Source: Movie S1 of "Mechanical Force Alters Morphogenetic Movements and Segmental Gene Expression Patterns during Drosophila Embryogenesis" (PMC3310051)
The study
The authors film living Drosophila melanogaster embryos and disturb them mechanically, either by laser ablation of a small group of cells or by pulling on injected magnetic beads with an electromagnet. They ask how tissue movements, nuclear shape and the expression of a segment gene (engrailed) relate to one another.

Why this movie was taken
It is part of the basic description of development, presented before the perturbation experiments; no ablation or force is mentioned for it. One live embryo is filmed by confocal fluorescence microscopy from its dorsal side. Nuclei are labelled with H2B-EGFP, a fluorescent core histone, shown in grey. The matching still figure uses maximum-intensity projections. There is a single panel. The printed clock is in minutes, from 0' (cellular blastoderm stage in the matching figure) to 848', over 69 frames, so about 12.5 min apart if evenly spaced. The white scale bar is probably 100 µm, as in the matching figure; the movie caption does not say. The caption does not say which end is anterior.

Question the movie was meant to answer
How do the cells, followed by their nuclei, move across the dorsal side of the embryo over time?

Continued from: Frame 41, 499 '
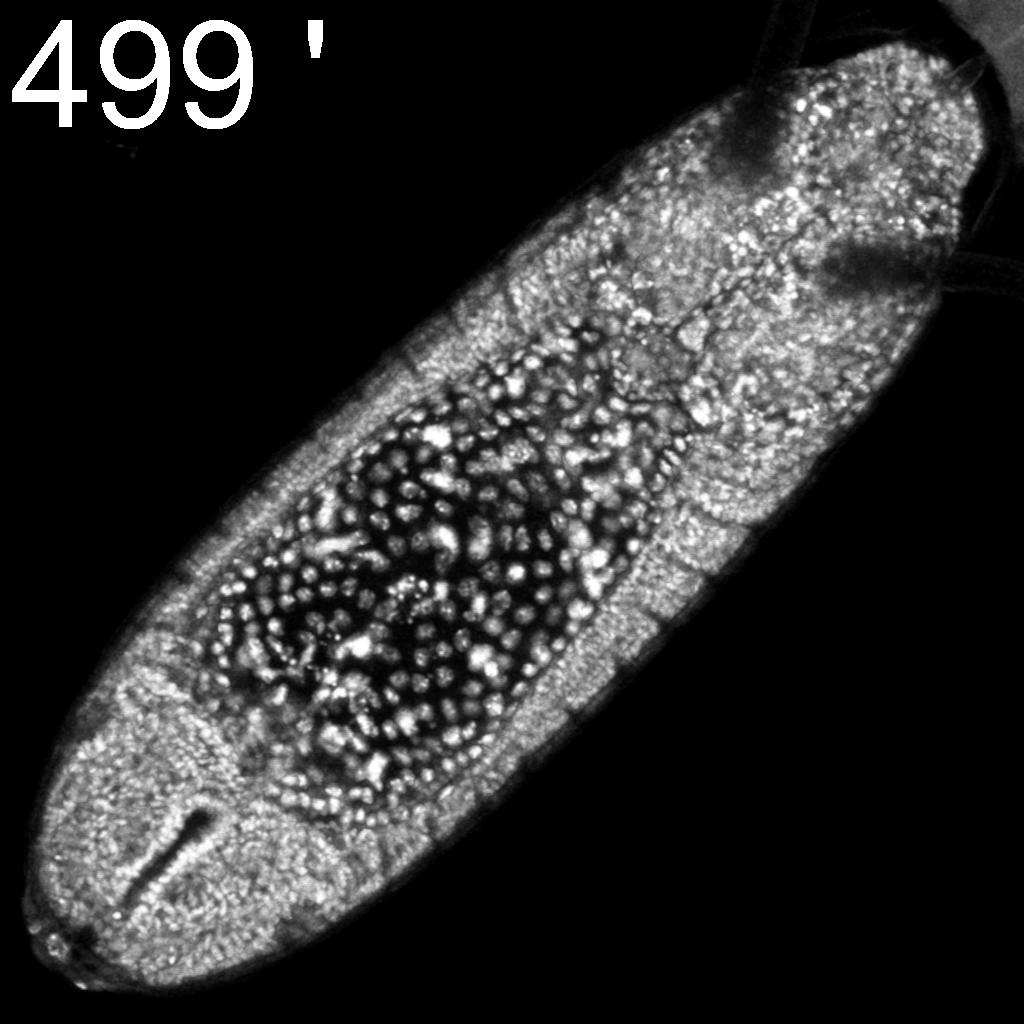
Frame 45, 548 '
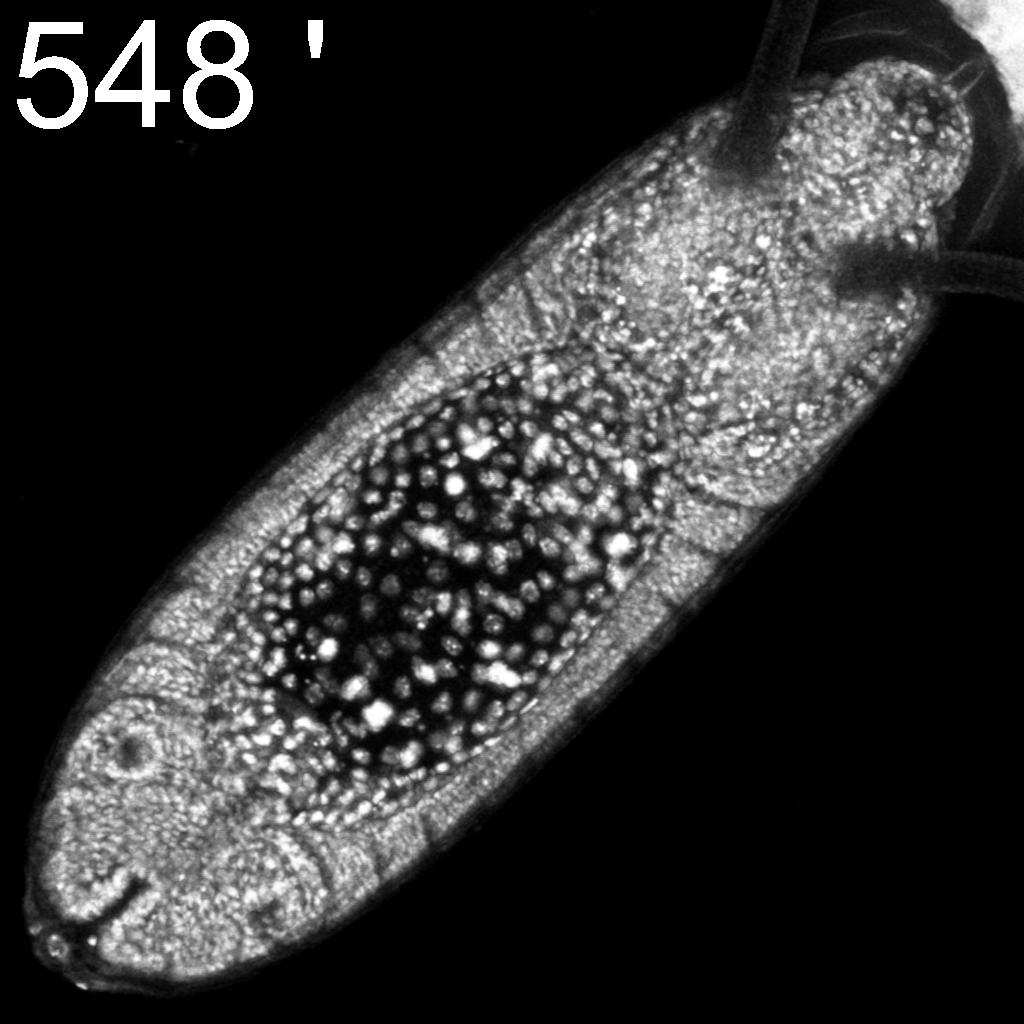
Germ band retraction is finishing, which supports the slowing suspected at 499'. The anal slit moves back by about 7% of the embryo's length in 49 min, half of that by 511', then only 1–1.5% per step as the tail reaches the posterior pole. From 536', a pair of dark-centred rings of nuclei flanks the tail midline. Their position and symmetry fit the developing posterior spiracles of the eighth abdominal segment, while curved grooves ahead of them mark tail segments.

The amnioserosa no longer gains ground. Its posterior border fills with small, crowded nuclei, probably compacting amnioserosa or underlying gut, and slender nuclei line its smoother flank edge, perhaps cells stretched along the margin. The opening does not clearly narrow, so dorsal closure cannot yet be claimed.

In the head, the midline groove fades and the clypeolabrum becomes a rounder lobe that draws slightly back from the eggshell, possibly the start of head involution.

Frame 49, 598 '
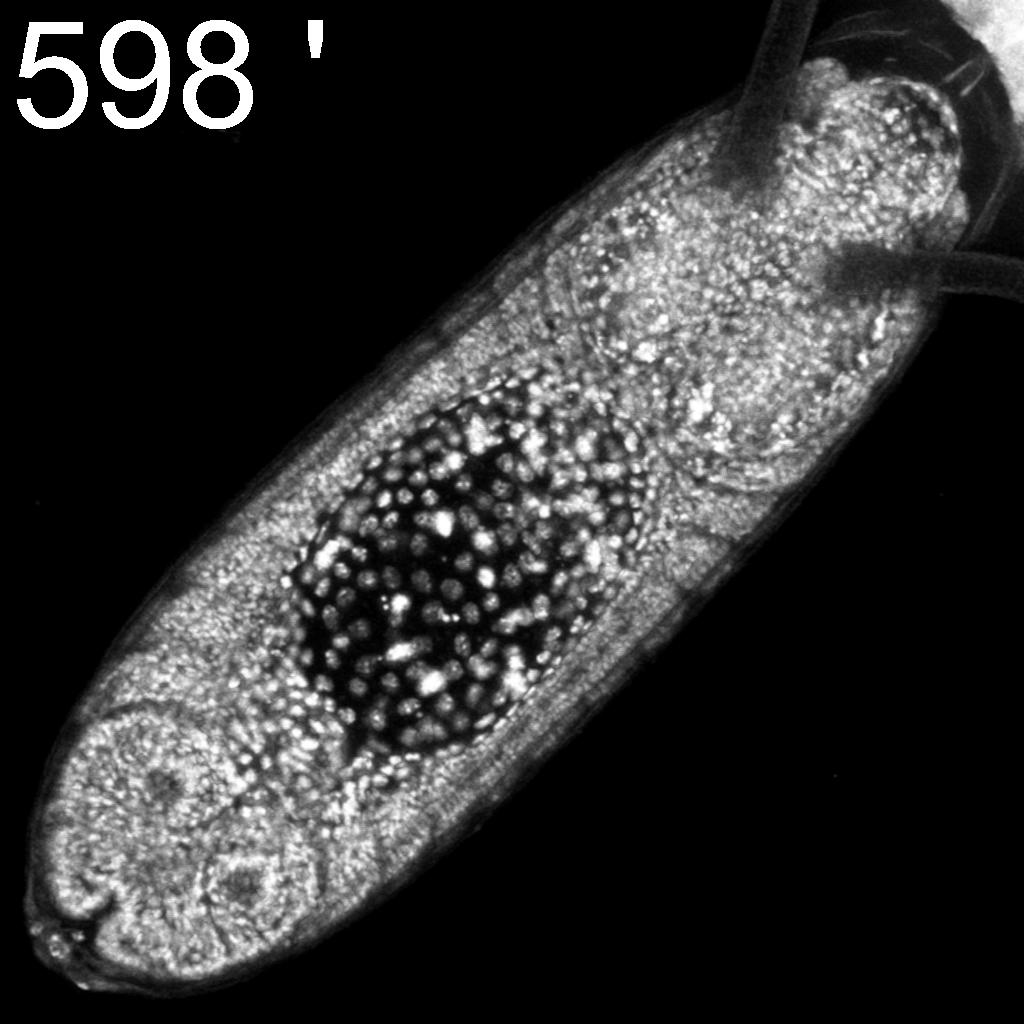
Dorsal closure now appears to be under way. After 561', epidermis gains ground from both flanks and from the tail, and the visible amnioserosa narrows by roughly a tenth. The paired dark-centred rings, probably posterior spiracles, come closer by over a third from opposite sides, so rolling of the embryo cannot explain the inward movement. In other work, contracting amnioserosa cells and an actomyosin cable at the epidermal edge share the pulling; the smooth border lined by thin, elongated nuclei fits a taut margin, but H2B shows neither force.

Central amnioserosa nuclei remain rounded and separate, while small, packed nuclei still occupy the posterior corner, perhaps compacting amnioserosa or underlying gut. The anal slit shortens and slips further round the pole, finishing retraction.

In the head, the clypeolabrum draws back further, and a small lobe emerges on either side of it from about 561–573', probably gnathal tissue. This strengthens the case for head involution.

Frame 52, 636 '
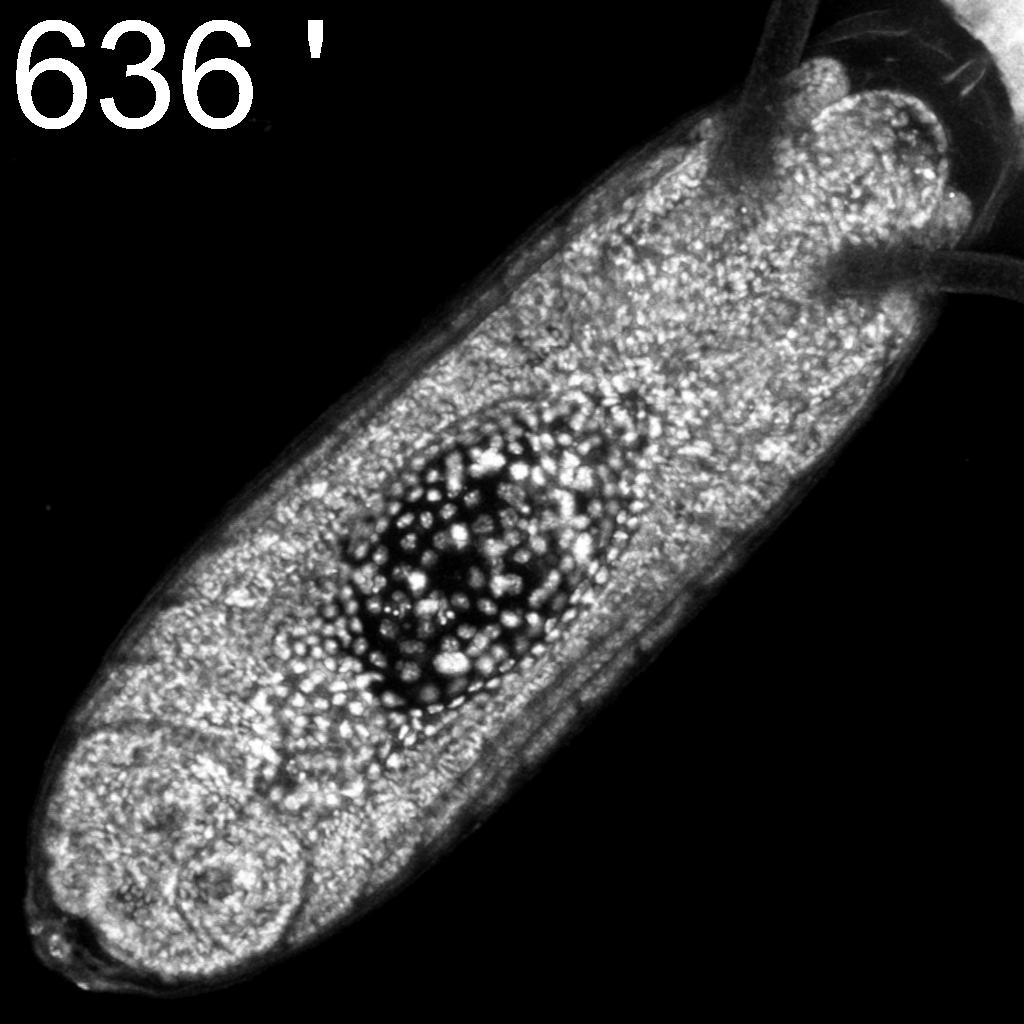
Dorsal closure is progressing steadily. The epidermis moves in from both flanks by similar amounts, narrowing the exposed amnioserosa by about a fifth in 38 min, and the opening tapers toward an eye shape. In other work, zippering at such corners joins the two sheets; no seam can be identified here. Central amnioserosa nuclei keep about the same spacing and size, so the territory is being lost at its rim and not yet by packing of its centre. In other work, peripheral amnioserosa cells contract earlier than central ones (PMC9574642), which fits, although marginal cells could also slip under the epidermis. Slender nuclei still line parts of the margin, while small, crowded nuclei occupy more of the posterior corner. Their even spacing there favours compacting amnioserosa over gut, though depth remains uncertain.

The two dark-centred rings come about a third closer again, so tail epidermis is also converging on the midline, while the anal slit almost disappears around the pole.

In the head, the clypeolabrum draws back and its flanking lobes stand out more, consistent with continuing involution. The curved grooves at the head–trunk boundary fade between 623' and 636'. The epidermis may be smoothing there, but a coarser nuclear texture across the embryo suggests focal depth also changed.

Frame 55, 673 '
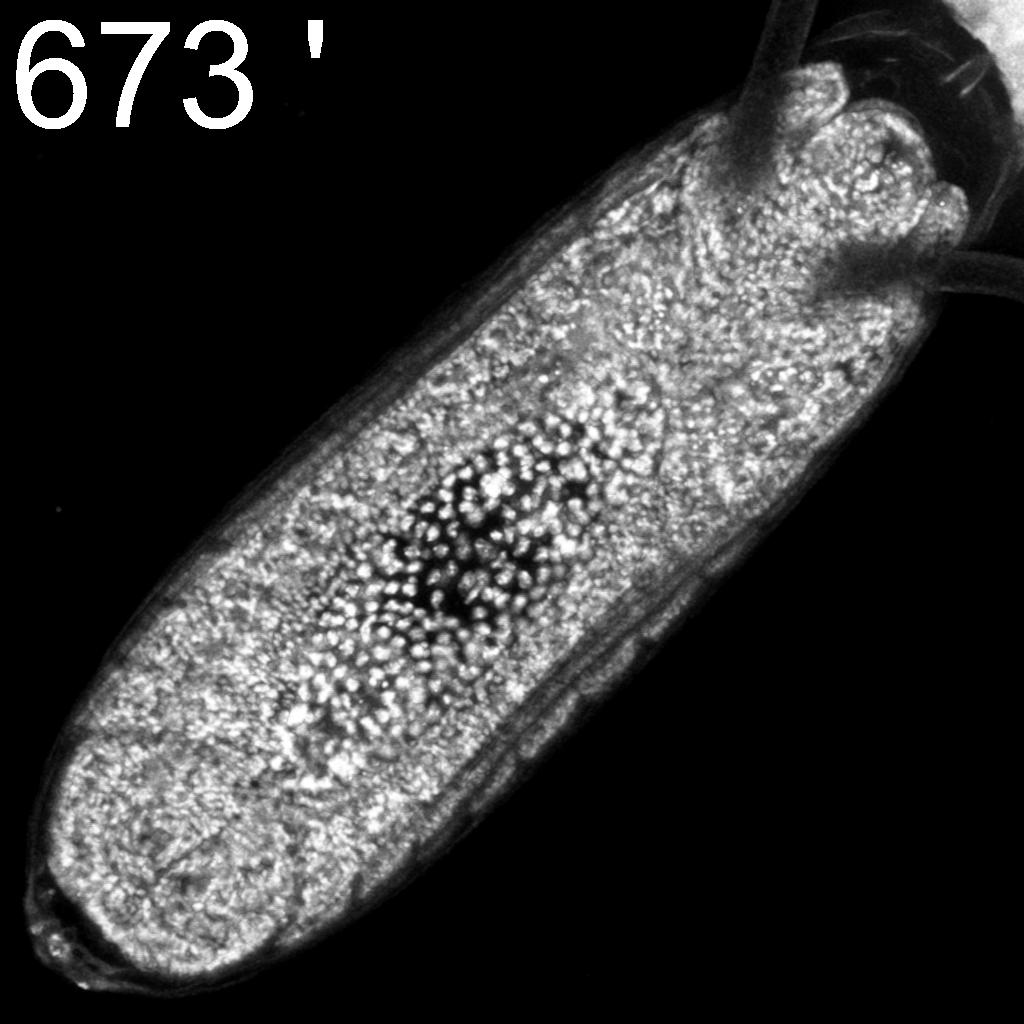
Dorsal closure is continuing mainly by narrowing: epidermis advances from both flanks, so the exposed amnioserosa loses roughly a quarter of its width while its length changes little. Its nuclei are packed closer together and the wide gaps between them shrink, which strengthens the case for apical contraction of these cells. Dim material between nuclei also spreads forward from the posterior end; it is probably gut closing over the yolk beneath, so contraction need not account for all of the filling. The slender marginal nuclei become hard to distinguish by 661', and neither a seam nor zippering can be identified.

The paired dark-centred rings blur and fade by 661', leaving a smoother tail and, by 673', a faint midline line. Continued convergence may have brought their tissue together, or they may have left the sampled depth; their loss makes my posterior-spiracle reading less secure.

In the head, the clypeolabrum narrows and retreats slightly while its flanking lobes enlarge and separate by sharp clefts, consistent with continuing involution.

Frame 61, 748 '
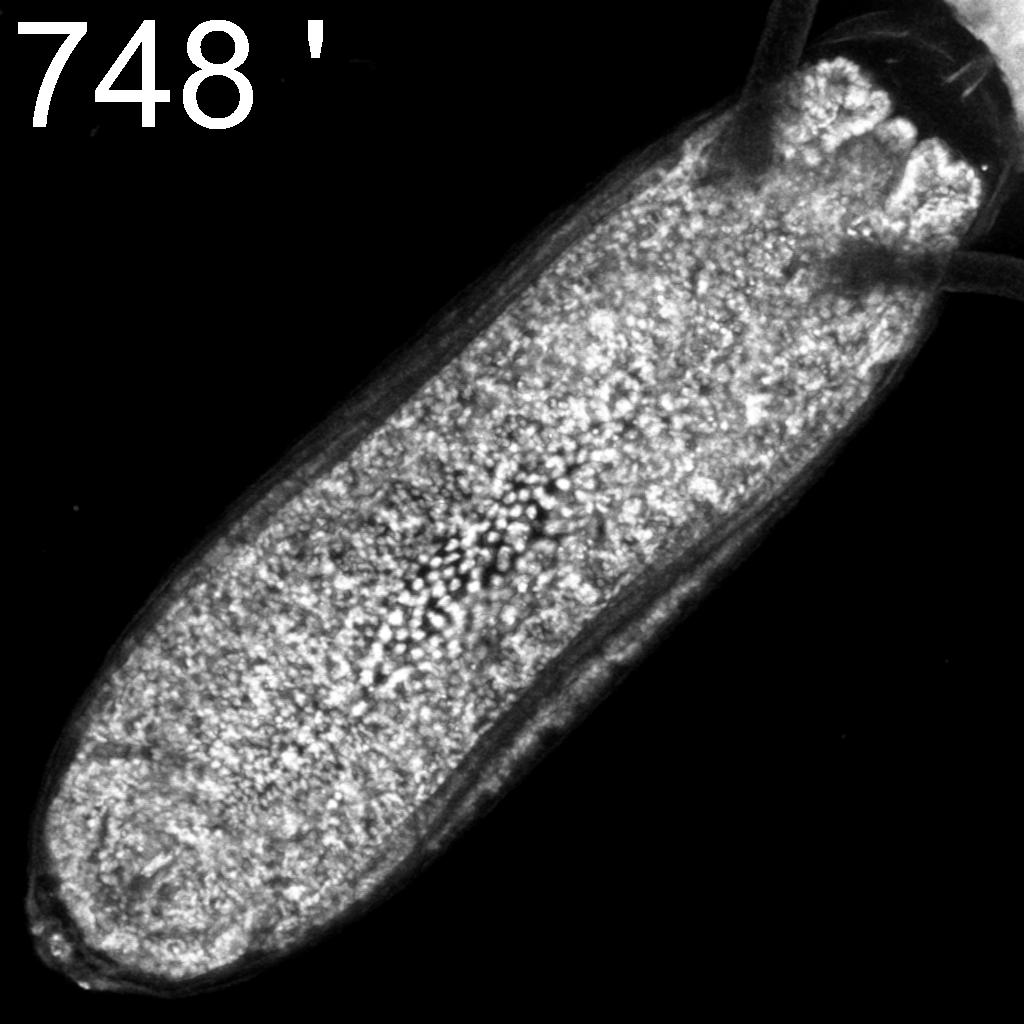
Dorsal closure is nearing its end, and the opening now shortens as well as narrows. Epidermis advances gradually from both flanks, so the visible amnioserosa loses roughly half its width and over a third of its length in 75 min, its ends drawing in clearly from 711' onward. Shortening from both ends fits zippering, where in other work cell protrusions match and join opposing epidermal edges (PMC9574642), although nuclei alone reveal no seam. The remaining amnioserosa nuclei are smaller and packed into a few rows, consistent with continuing apical contraction. Some cells have probably slipped beneath the epidermis, but individual ingressions or deaths cannot be followed. Small, closely spaced nuclei on one flank of the opening probably belong to the advancing epidermis.

Head involution also progresses: the clypeolabrum shrinks to a small, recessed knob, most clearly after 711', while its flanking lobes enlarge and close in around it. It is probably drawing inward or beneath them. Faint oblique lines running from the front of the opening toward the head's flank, visible at about 673–698', then fade, leaving more continuous epidermis.

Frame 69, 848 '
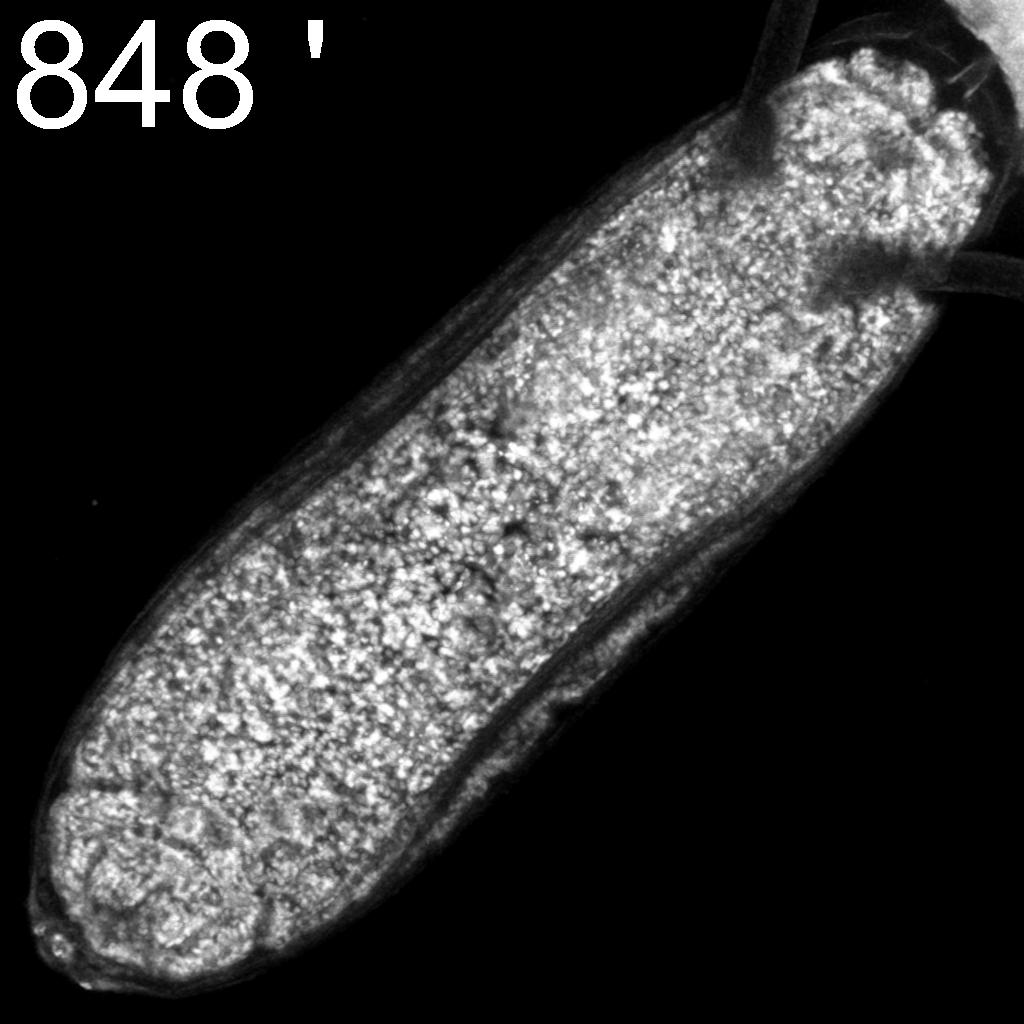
Dorsal closure appears to finish. The distinct, separated amnioserosa nuclei persist at 760', shrink to a narrow strip by about 785-798' and to a small midback remnant by 810', then can no longer be distinguished by 835-848'. Crowded nuclei now run from flank to flank, so the epidermal sheets have probably met, although the sealing of their edges cannot be seen. In other work, amnioserosa cells internalize and die as closure ends. Tiny bright specks scattered across the back from about 810' fit this, but they could also be debris in macrophages, and the last small dark gaps do not form an opening.

Head involution also advances: the clypeolabral knob is lost from view by about 798', while the flanking lobes push forward, broaden and press together. From about 798' a transverse groove deepens behind the lobes as dorsal head tissue piles up against them, probably the dorsal fold that will slide over the head. The clypeolabrum has probably been drawn inward or covered. Curved grooves sharpen around the tail, consistent with posterior segment boundaries deepening. The embryo thus ends with a continuous dorsal covering, completing the unperturbed reference sequence.

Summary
The embryo shapes its back by moving connected epithelial sheets, first drawing the germ band over it and then away, and finally covering it with epidermis. At 0' a single blastoderm sheet of nuclei surrounds the yolk. By 24-49' the cephalic furrow folds in, and the germ band sweeps forward behind the posterior midgut pocket, advancing about a sixth of the embryo's length in 12 min. It then slows step by step, and its tip holds from about 199-212' to 299', while nuclei become smaller and denser and probable tracheal pits open in sequence. Trunk tissue near the posterior pole already slides back from about 212'; the tip follows from 299-311'. Retraction accelerates to about 5% per step from 424', peaks around 474-486' and finishes by about 548', as segmental grooves appear and amnioserosa occupies the vacated back. From about 561' the flank epidermis converges; amnioserosa is lost first at its rim and packs centrally from about 661', and is indistinguishable by 835-848'. The clypeolabrum recedes meanwhile, consistent with head involution. In other work, intercalation, endoderm pull (PMC4636290), amnioserosa pulling and zippering (PMC9574642) drive these movements; H2B-EGFP shows none of those forces.

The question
Cells on the dorsal side first move forward with the extending germ band (24-199'). The tail then pauses while the trunk begins to return (about 212-299'), all of the band returns posteriorly (about 299-548'), and lastly epidermis moves from both flanks toward the midline (561-835'). The movie answers this clearly at tissue level. At 162' the band fills most of the back behind the head; at 436' its lobed tip is retreating; at 548' the amnioserosa lies in an oval opening; at 848' packed nuclei cover it. The answer is only partial for single cells: nuclei crowd, divide and shift between 12.5-min frames, projections merge depths, and neighbour exchange, membranes and final sealing are unseen.

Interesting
1. Amnioserosa nuclei change shape reversibly: beside the extended band they are elongated along it (length about 1.7 times width at 374-399'), and rounder as it leaves (about 1.5 from 424'). Passive stretch is not the only explanation: in other work these cells elongate by themselves and are compressed (PMC11234378), and tilt could contribute. I am moderately sure of the shape change, less of its cause. Membrane and nuclear markers in 3D, with local laser cuts, would test this.

2. Retraction starts in the trunk, nearly 90 min before the tail tip moves, and peaks late, whereas extension is fastest early. Pull on the band's crook around the pole may build up, or resistance at the tip may fall. The timing is fairly secure, the cause a guess. Cutting amnioserosa beside the crook or over the tail at several times and measuring recoil and band speed would separate these.

3. Bright clumps rearrange among amnioserosa nuclei (424-548'), while condensed specks multiply in the head from about 311'. Clumps may be yolk nuclei or macrophages; specks may be dying cells or engulfed debris. I am moderately sure that some clumps lie deeper, less sure of identities. Macrophage and caspase reporters with single-plane imaging would distinguish them.

